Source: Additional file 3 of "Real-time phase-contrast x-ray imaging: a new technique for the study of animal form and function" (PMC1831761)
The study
The authors use synchrotron x-rays to film the inside of small, opaque, living insects, and test how image quality trades off against harm to the animal.

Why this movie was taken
It is an example of using labelled food to view the gut. A carabid beetle (Pterostichus stygicus, about 210 mg) was fed macerated larva sprinkled with cadmium powder (CdWO4 in the methods, which name another carabid for this feeding). Single greyscale panel, 25 keV x-rays, dorsoventral projection through the pterothorax; all depths overlap. Cadmium absorbs x-rays and looks dark; gut without it is not visible. Edges of other structures show by phase contrast. Circular structures at the top are the mesocoxae, so anterior is probably up. The bag-like structure at centre left is the crop; the cylindrical one on the right is the proventriculus, a valve leading to the midgut. Dark bands on the left are beam artifacts. View 3.3 × 2.5 mm. No clock; playback speed is not stated.

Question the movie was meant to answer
What, if anything, do the foregut and its labelled contents do over time in the beetle?

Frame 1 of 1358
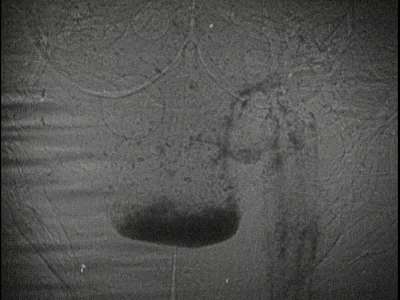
The beetle's foregut is a muscular, cuticle-lined tube that stores a meal and meters it onward. Swallowed food collects in the crop, a distensible bag whose wall muscles can squeeze and mix it. The proventriculus, a muscular valve, then controls passage to the midgut, where most absorption occurs. In carabids generally, midgut enzymes can also pass forward, so digestion begins in the crop. The dense cadmium tracer in this meal marks lumen contents, not the wall or muscles; the movie asks whether the foregut moves them, in which direction, and with what rhythm.

The crop is already loaded. Most tracer lies in its posterior end, where the wall bounds it as a smooth, rounded margin, while the pool's anterior edge is diffuse and grades into scattered grains. Such heavy powder may have settled there if the animal is held head-up, so the pool need not reflect muscular packing. Tracer also outlines a rounded chamber beside the crop and forms lengthwise streaks behind it, so some food has reached the proventricular region; the streaks probably lie between lengthwise folds of its lining, though overlapping midgut is possible. One frame cannot show whether either organ is contracting or whether the valve is open.

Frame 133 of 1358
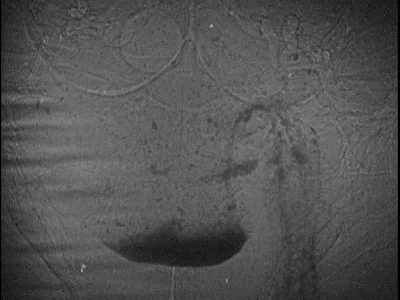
The foregut is actively moving inside a nearly still skeleton. Early on the crop makes a brief squeeze: its outer wall draws in by about 0.1 mm and the tracer is heaped toward the proventricular side. As this ends the front of the proventriculus drops by about 0.1 mm. Both organs finish roughly 0.15–0.2 mm further back, while the coxal arches and midline cuticle stay within 0.01 mm, so this is not the whole beetle sliding. Gut muscles, or pressure from the abdomen, may pull or push the connected organs together.

After the squeeze the wall relaxes and the pool bulges toward the side away from the proventriculus, then swings back and ends further posterior. Grains ahead of it are rearranged, consistent with stirring, yet the dense pool stays posterior, which fits settled powder. A thin ring, probably a gas bubble in the crop, drifts about 0.4–0.5 mm headward after the squeeze, as expected if the head is up.

Where crop and proventriculus meet, a tracer tongue sharpens and tilts, perhaps food held in a fold or near the valve entrance. Its persistence gives no clear evidence of net passage to the midgut.

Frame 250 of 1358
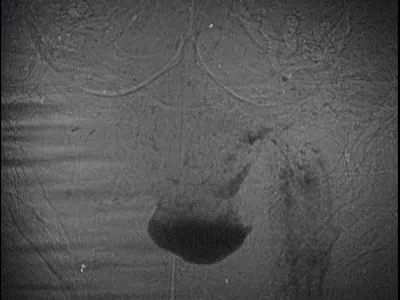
The crop contracts and relaxes in repeated cycles, moving its contents back and forth. Its posterior wall first becomes angular, then the dense tracer is heaped toward the proventricular side, with a thin tail trailing behind. The crop relaxes into a broad bag, goes angular again and now contracts strongly: the far wall draws inward and the pool narrows from about 1.2 to 0.85 mm. Circular or oblique wall muscles probably drive this, since the coxal arches barely move, although soft structures around the coxae rearrange and leg movement could add pressure.

The pool lifts during the first squeeze and levels out when the wall relaxes, which supports heavy powder resettling between strokes.

The proventriculus moves before that first squeeze peaks. Its streaks slide and straighten, its front drops by roughly 0.15–0.2 mm and its rear moves headward, so it shortens, about 10–20 frames ahead of the peak. Its rounded front outline collapses into a compact patch. Crop and valve therefore seem to act in sequence, as parts of one cycle. The tracer tongue curls, flattens and then steepens with the crop wall, consistent with food held in a fold. Mixing is evident; net delivery to the midgut is not.

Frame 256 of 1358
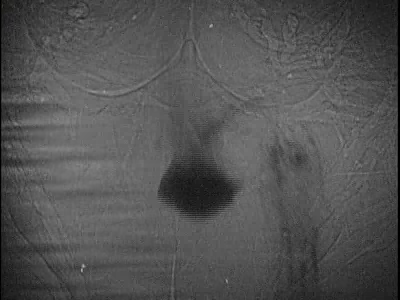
The crop's contraction now becomes a fast stroke that drives food forward. Within a few frames its posterior end rises about 0.35 mm, the pool narrows from roughly 0.85 to 0.7 mm, and its flat top is drawn into a flask with a neck. Shortening along the body axis plus narrowing suggests that longitudinal and circular wall muscles contract together.

A diffuse tracer column now reaches from this neck up between the coxal arches, where there was little before, so some powder is suspended and pushed toward the oesophagus. This is retrograde flow. Many carabids regurgitate crop fluid, but no exit from the foregut is visible here, and the stroke may simply mix.

The bridging tracer beside the crop is swept forward and inward, and the proventriculus shifts about 0.1 mm toward the crop without visibly gaining tracer. The coxal arches hold, but soft tissue around them rearranges, so a body-wall or haemolymph pressure pulse may assist.

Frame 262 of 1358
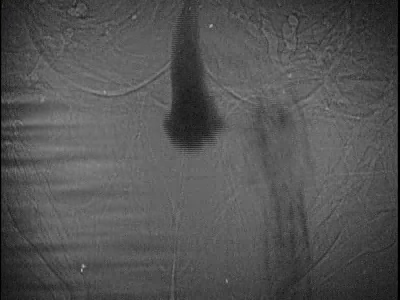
The crop carries through its forward stroke and drives the dense food mass itself, not just suspended powder, toward the head. The pool's posterior end advances another 0.55 mm or so, and its broadest part narrows from about 0.7 to 0.5 mm. The thin tracer column fills into a dense trunk running between the coxal arches and out of view. It first forms a cone with a faint tip and then thickens as the rear is squeezed, as expected if contraction from behind pushes food into the narrower anterior foregut.

The tongue of tracer beside the neck merges into this stream. The proventriculus follows by roughly 0.3 mm and its streaks straighten, so its lining is probably being stretched by its attachment to the shortening crop. It gains no obvious tracer, so the valve may be shut.

The coxal arches stay put, though soft tissue near one coxa shifts, leaving room for a pressure assist. Whether the food is regurgitated or returns is decided beyond the field.

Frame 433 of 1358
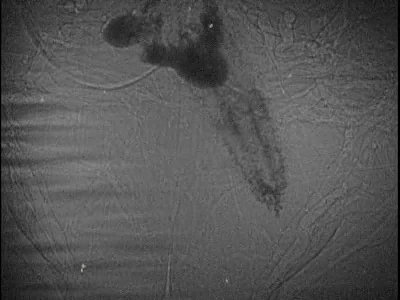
The foregut completes its forward stroke, then slowly relaxes and refills. Dense food first leaves the field entirely and the proventriculus is hauled forward by more than 1 mm. Its posterior end, previously out of view, stops near the mesocoxae, while the coxal arches shift by only about 0.05 mm. The organ then creeps back by roughly 0.5 mm, narrowing and tapering as it goes. Its attachment to the shortened crop probably pulled it, with slower recoil or hindward traction returning it.

Food reappears between the coxae, first as a side lobe, then as a dense bag joined to it by a neck. At least some was therefore held forward in the foregut rather than lost at the mouth. The crop wall probably relaxes unevenly, since food enters separate lobes instead of one settled pool.

Grains line the proventriculus as fringed streaks, perhaps caught in cuticular folds or spines. They stop at its posterior tip, which argues that the earlier streaks were not midgut and that little tracer has passed the valve.

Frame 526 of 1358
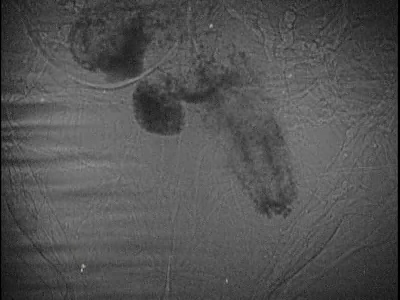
The relaxing crop refills backward and redistributes its meal among compartments, with little going into the valve. The dense food beside the proventriculus spreads sideways, then forms a curved sausage that is briefly continuous with the side lobe, before rounding into a bag whose posterior end lies about 0.4 mm further back than before. The side lobe meanwhile swells from roughly 0.3 to 0.6 mm across and turns grainy, so food and fluid are probably entering it, some perhaps from the sausage. Travelling constrictions and local relaxation of the wall would explain these changes, with gravity possibly helping.

A small plug left at the proventricular entrance thins into a tongue joining it to the bag. Its return after the stroke supports a lasting fold or channel there.

The proventriculus makes a stroke of its own, and it starts at the rear. Its tip slides back about 0.2 mm while a paler, stretched zone travels from the tip toward the front; the tip is then drawn forward about 0.1 mm as the organ widens and its point turns blunt. A contraction running headward, followed by shortening, is the likeliest cause, though changing tension from the crop may add to it. Such a wave would work against delivery to the midgut, and grains still end at the tip.

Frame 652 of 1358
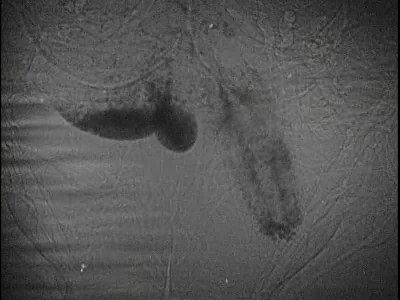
The crop relaxes into its posterior position and rejoins its compartments. The side lobe's rear margin moves back about 0.5 mm, and its food spreads into a crescent, then a flatter-topped pool with loose grains ahead. The lobe now looks like the main crop bag refilling rather than a side pocket, with heavy powder settling in it. The smaller bag shifts back only about 0.15 mm and stays separated by a cleft until late, when dense food bridges the two. A wall fold or local constriction probably opened between them, though overlap in projection could contribute. A plume then rises from the junction as the proventriculus shortens, suggesting renewed squeezing there in the same cycle.

The proventriculus repeats its stroke. A narrowed, stretched zone starts near the tip, pushing it about 0.35 mm further back, and runs headward at roughly 16 µm per frame; when it reaches the front, both ends draw together and the organ widens. Circular contraction spreading forward, then longitudinal contraction, would explain this better than crop traction alone. This is a retrograde wave, directed toward the crop. The tracer tongue linking the valve to the bag disappears, and grains still end at the tip, so mixing continues without evident delivery to the midgut.

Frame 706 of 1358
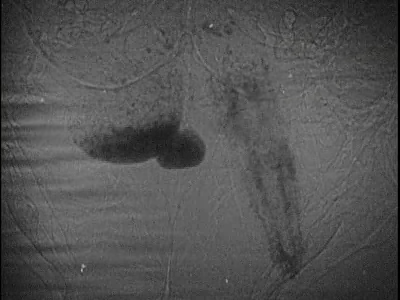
The crop keeps relaxing and settles its stirred contents, while the proventriculus starts another lengthening stroke. The plume from the junction briefly fans toward the coxae, then curls over the main bag as fingers, collapses into a layer and merges with the pool. The squeeze there has probably eased, leaving return flow and gravity to bring the powder down. Both bags move back by about 0.15–0.2 mm. The main pool's outer tail draws inward and blunts, and the smaller bag becomes broader and flatter-ended. They stay joined by dense food, though the cleft persists behind them, suggesting a wall fold or a held constriction.

The proventriculus extends its tip by about 0.3 mm, slowly and then faster, narrowing to a point while its front end hardly moves. Contracting circular muscles at the rear would explain this, although a hindward pull from the midgut could also stretch and thin it. This fast extension begins about 130 frames after the previous one, which itself began about 135 frames after the one before, so the organ is probably cycling rhythmically. Grains still end at the tip and give no evidence of delivery.

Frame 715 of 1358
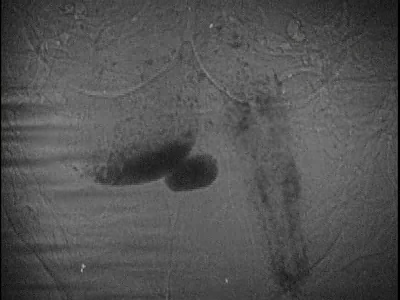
The beetle's foregut is pulled or pushed backward in a quick shift that tilts the crop's contents, and this time the body also moves. The smaller bag drops about 0.2 mm and moves 0.1 mm toward the proventriculus, mostly before the coxal arches slip back by about 0.07 mm late in the interval. Curved edges beside one mesocoxa are rearranged, probably as the leg base turns, so leg or body muscles may be adding pressure or traction.

The main bag's wall is probably contracting unevenly. Its food slopes up toward the junction and its outer tail draws in by roughly 0.15 mm, breaking into loose grains. The notch between the bags deepens but dense food still bridges them, so this is local stirring, not another forward stroke.

The proventriculus shifts back almost as a unit, by about 0.12 mm at its front and 0.15 mm at its rear, and its tip broadens. About half of that matches the body's slip, so traction or body movement explains this step better than circular squeezing, and the lengthening stroke has slowed. No tracer is seen passing the tip, now near the edge of view.

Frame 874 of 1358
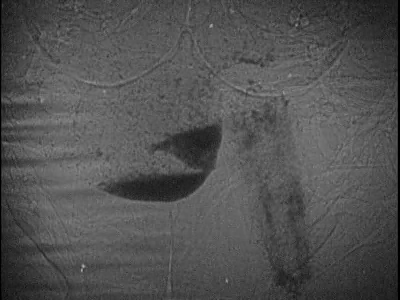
The crop squeezes hard, then relaxes and opens its two bags into one. First the smaller bag rises beside the main pool. The wall then tightens at two places, leaving a deep rounded pocket between side lobes, while dense food wells forward in a plume that stops short of the coxae. Local circular constrictions would explain this better than the whole-crop shortening of the earlier forward stroke.

As the wall relaxes, the outer cleft disappears under one smooth margin, so the cleft was probably a temporary constriction. Heavy powder settles into a flat-topped crescent, yet a wedge persists ahead of it along the proventricular side, perhaps held by an inner fold or overlapping at another depth.

The proventriculus completes another retrograde cycle: the narrowed, stretched zone runs on from rear to front, then the organ shortens and widens just as the crop begins its squeeze. The last two shortenings were also about 135–140 frames apart, so crop and valve probably share one rhythm. The coxal arches shift back about 0.1 mm and then forward 0.2 mm, so body movement contributes. The proventricular tip is out of view for about a third of the interval and then lies near the edge; no delivery is seen when it can be judged.

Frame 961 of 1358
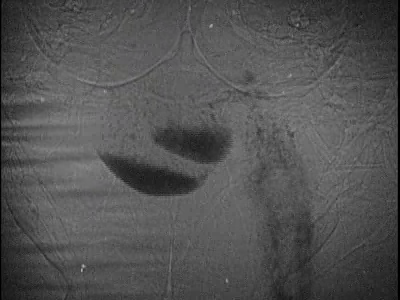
The crop squeezes strongly again and relaxes, and this time its meal separates into two dense layers. The main pool is first drawn into a triangle, then narrows from about 0.9 to 0.55 mm, excluding a thin tail, and packs against the anterior wedge. It reopens to about 1 mm, tilted toward the outer wall. The coxal arches hold still, so crop muscles rather than body movement probably drive this cycle; food stays short of the coxae, suggesting mixing.

After relaxation, grain-filled fluid separates the layers, while the smooth bag margin continues past both. Each has a sharp posterior edge and a more diffuse front, as if powder rests on a surface, which supports an inner fold holding the wedge, though two depths could overlap.

The proventriculus runs another headward wave. Its tip is pushed out of view first, the stretched, narrowed zone then passes forward at roughly 17 µm per frame, and near the end it reaches the front, which thins, bends and drops back about 0.2 mm. Crop squeezing came while this wave was still in mid-organ, so the two are not locked at a fixed delay. With the tip hidden, delivery to the midgut cannot be judged, but the wave itself runs the other way.

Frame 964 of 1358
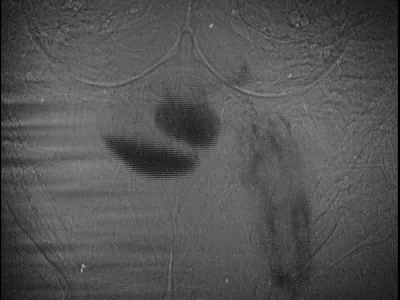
The crop begins another fast forward stroke, its first sharp shortening since the two layers formed. Within three frames both layers move headward by about 0.12–0.15 mm while the coxal arches hold still, so the gut is moving inside the body. The comb-like edges, from interlaced video, confirm rapid motion.

The anterior wedge is squeezed most. It narrows from about 0.65 to 0.53 mm, and its diffuse front advances roughly 0.25 mm, twice as far as its rear, so food is being displaced forward as well as carried with the wall. Local circular contraction added to longitudinal shortening would explain this. The posterior layer rises almost intact, and the gap persists although it tightens near the proventricular side, which fits an inner fold moving with the wall.

The proventriculus is drawn forward too, probably by its attachment to the crop, bringing its tip back into view. Grains still end near there, so no delivery is evident, though little space beyond it is visible. Tracer beside the coxa spreads, perhaps as a foregut fold is displaced.

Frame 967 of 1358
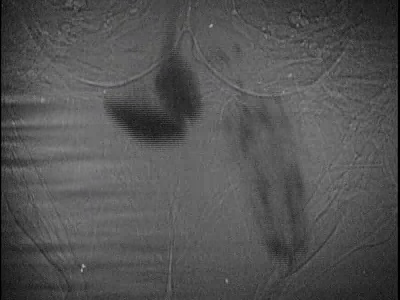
The crop's shortening now becomes a full forward stroke, pushing food past the coxae toward the oesophagus. Within three frames the anterior wedge narrows from about 0.54 to 0.39 mm and elongates into a teardrop, whose tip feeds a diffuse tracer column running between the coxal arches and out of view. This repeats the first stroke's early pattern, so forward ejection from the crop is recurrent. Circular squeezing probably adds to longitudinal shortening.

The posterior layer follows by roughly 0.25 mm, its outer tail rising most, and shortens across. Dense food now bridges the layers near the proventricular side while a cleft persists on the outer side. Any inner fold is therefore probably incomplete or flexible, though overlap in projection could also make this bridge.

The proventriculus is hauled forward by 0.15–0.2 mm and slightly inward. Its tapered tip and the space behind it are now visible, with no tracer beyond. The coxal arches stay put, but edges within one coxa rearrange, so leg muscles may add pressure.

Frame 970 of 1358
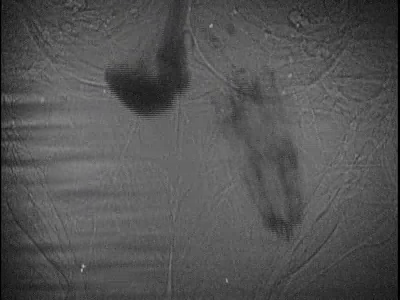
The crop is now driving its dense meal toward the oesophagus, emptying its anterior compartment first. The teardrop-shaped wedge narrows from about 0.39 to 0.26 mm and lengthens into a dense trunk that runs between the coxae and out of view, where only diffuse tracer ran before. Circular muscles are probably squeezing this part while longitudinal muscles pull up the rear.

The posterior food rises another 0.25 mm but keeps its overall width, so it is mostly carried forward, not yet wrung out. Its posterior end becomes a blunt V, and dense food joins it broadly to the trunk. The cleft survives only as a notch in front, so any inner fold is flexible and leaves a wide passage.

The proventriculus follows by 0.2–0.25 mm at both ends and slightly inward, almost as a unit, which fits traction from the crop better than its own contraction. Its front bends across the coxal arch, which holds still. No tracer is visible beyond its tip, so the flow remains retrograde.

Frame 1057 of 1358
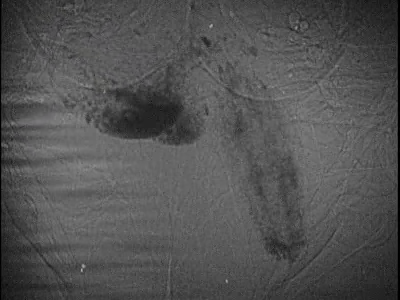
The crop completes its second forward stroke, then relaxes and takes food back. The stroke first pauses for a few frames, then resumes, so its posterior end rises another 0.5 mm in all, carrying most dense food to the coxae; unlike the first stroke, some dense food stays in view throughout. The end then moves back about 0.8 mm, quickly at first and more slowly as the bag widens, suggesting active emptying followed by wall relaxation, with gravity perhaps aiding refilling.

Food returns as a dense side lobe beside a thin layer, as after the first stroke, so uneven relaxation may be a regular part of the cycle. The lobe swells and breaks into grains, probably as fluid mixes in, then settles into a pool with a paler bag next to the proventriculus. Any fold between them is probably mobile.

The proventriculus stretches back about 0.4 mm and develops a narrow front waist with a grain-filled bulb ahead of it, then loses both, widens and shortens by 0.1–0.15 mm. Local circular contraction and release fit this, and the coxal arch beside it holds still, so gut muscles rather than leg pressure probably drive it. No tracer appears beyond its tip: this cycle shows mixing, not delivery.

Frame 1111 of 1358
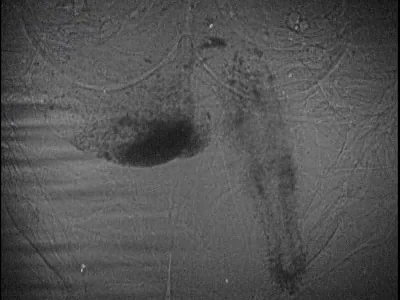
The crop continues its slow relaxation and reopens, while the proventriculus finishes one shortening and starts the next lengthening. The main bag's rear margin moves back steadily by about 0.2 mm, and the paler bag's by half that, so the cleft closes under one nearly smooth edge. This supports a mobile fold. Fine grains spread through the space up to the coxae, suggesting fluid suspends light powder, while the dense food banks toward the proventricular side despite settling. Uneven wall tone could hold it there.

A small plug between the coxae dips backward by roughly 0.18 mm, bending into a chevron whose arms point to the crop and to the front of the proventriculus, then rebounds and flattens. It is therefore probably food in the bend joining the two organs, pulled back as the proventriculus ends its shortening.

The proventriculus then lengthens again from the rear, its tip reaching about 0.26 mm further back as that end narrows, while the front is still wide. Clumps become clearer at its front, either gathered there or newly admitted; overlap prevents a decision. Grains still end at the tip, so delivery remains unshown.

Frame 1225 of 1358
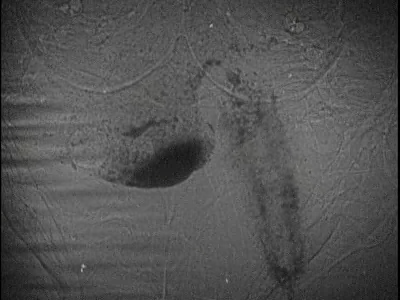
The proventriculus carries its narrowing wave through to the front, then shortens forcefully and pulls its connection with the crop backward. The narrow zone travels headward at roughly 18 µm per frame and swells the front into a grain-filled bulb that pushes about 0.1 mm forward under the coxal arch. The plug between the coxae spreads into an inverted U, outlining the bend from the crop to the valve front. The arch and valve front then drop about 0.3–0.4 mm while the valve tip rises by 0.1 mm and the organ widens, which fits longitudinal muscle contraction. It later partly re-extends, and the arch rebounds roughly halfway. The coxal arches do not shift, so gut muscles probably drive this.

One clump shifts from the crown of the bend onto its proventricular limb, a hint of food approaching the valve, though no tracer is seen beyond the tip. A wave running from tip to front would push contents back toward the crop.

Around the same shortening, the crop squeezes its dense pool only slightly, from about 0.7 to 0.6 mm. It then relaxes further back, leaving a strip of food stranded ahead of the pool, perhaps on an inner fold.

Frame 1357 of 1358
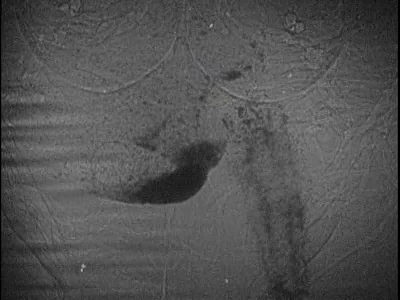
The crop keeps relaxing backward, but part of its wall stays constricted and holds the meal in unequal parts. Its rear margin moves back about 0.13 mm, while dense food swells into a knob on the proventricular side above a sharp waist, probably a local muscle constriction. The stranded strip balls up, flattens into a wedge and disperses, so fluid is still moving around it.

The proventriculus completes one more cycle. Its tip extends to the edge of view, the narrow zone runs headward at about 14 µm per frame, and the front swells and advances roughly 0.25 mm under the coxal arch. It then collapses and drops nearly 0.5 mm within about 20 frames before recovering slightly, ending only 0.1–0.15 mm behind its start. This follows the previous shortening by about 140 frames. Coarse clumps sharpen at its front, perhaps gathered there by folds. The clump near the valve rides headward with the bend, swings back nearly 0.5 mm and ends close to where it began, outside the front, so it did not enter.

Across this movie, the foregut repeatedly squeezes food headward, takes at least some back and stirs it, while the proventriculus cycles with waves that run toward the crop. Delivery to the midgut was never shown, though the outlet was often hidden.

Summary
The beetle's crop stores and mixes food; the proventriculus is the valve between it and the midgut. No clock is shown, so times are frame numbers. The crop began with dense tracer pooled posteriorly (1) and squeezed it repeatedly (by 250). In a fast stroke (250–262) it shortened and narrowed, driving food between the coxae toward the head. Food then reappeared in separate lobes (by 433), and the crop slowly relaxed backward, with further squeezes (652–961) moving food between compartments that opened and closed. A second stroke (961–970, then a pause and a second push) again sent a dense trunk forward, followed by return and refilling (by 1057). Between strokes the proventriculus cycled: its tip extended, a narrowed, stretched zone ran headward from tip to front at roughly 14–18 µm per frame, and the organ then shortened and widened (by 526, 652, 874, 1225, 1357). Most of these shortenings came about 120–140 frames apart, often with a crop squeeze close in time. The coxal arches moved far less than the gut, so gut muscles were probably the main drivers; body movement was clear mainly at 706–790. At the end (1357) the crop still held a large, unevenly distributed meal.

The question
Largely answered for movement, not for delivery. The crop squeezes and relaxes, shifts food headward in two large strokes (250–262, 961–970) and takes at least some back (433, 1057), stirring it between strokes. The proventriculus is dragged by each stroke (433, 970) but also has its own recurring cycle, with waves directed toward the crop. Tracer lines it throughout, but none was seen beyond its tip when that was in view (433, 706, 1057). Delivery to the midgut is therefore not shown, nor excluded, because the tip was sometimes hidden and unlabelled fluid is invisible. Regurgitation, a known carabid defence [PMC12189720], is also undecided, since the mouth is out of view. Two strokes cannot establish a rhythm for the large strokes; without a clock, the cycle's period in seconds is unknown.

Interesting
1. The proventriculus holds grains in fringed streaks ending at its tip (433, 970). Its folds or spines may retain particles while fluid passes. This is a guess; a closed valve or sticky powder would look similar. Feeding soluble and particulate contrast together, then examining the lining by electron microscopy, would test it.

2. Proventricular waves run from rear to front (652, 1225, 1357), the reverse of delivery. They may return fluid or enzymes to the crop, or keep a closed valve clear; I am fairly confident of the direction, not of the role. In locusts, stomatogastric ganglia generate foregut rhythms [PMC3429060], so recordings from these nerves with and without crop attachment would test whether the crop and valve share one generator.

3. The crop forms temporary compartments whose cleft opens and closes (715, 874, 1057), perhaps aiding mixing with forward-moving enzymes. Mobile constrictions are likely, a digestive role speculative, and overlap in depth possible. Tomography and dyed enzyme tracking would help. Lighter tracer and varied x-ray doses should also check whether heavy powder or irradiation provokes these movements.

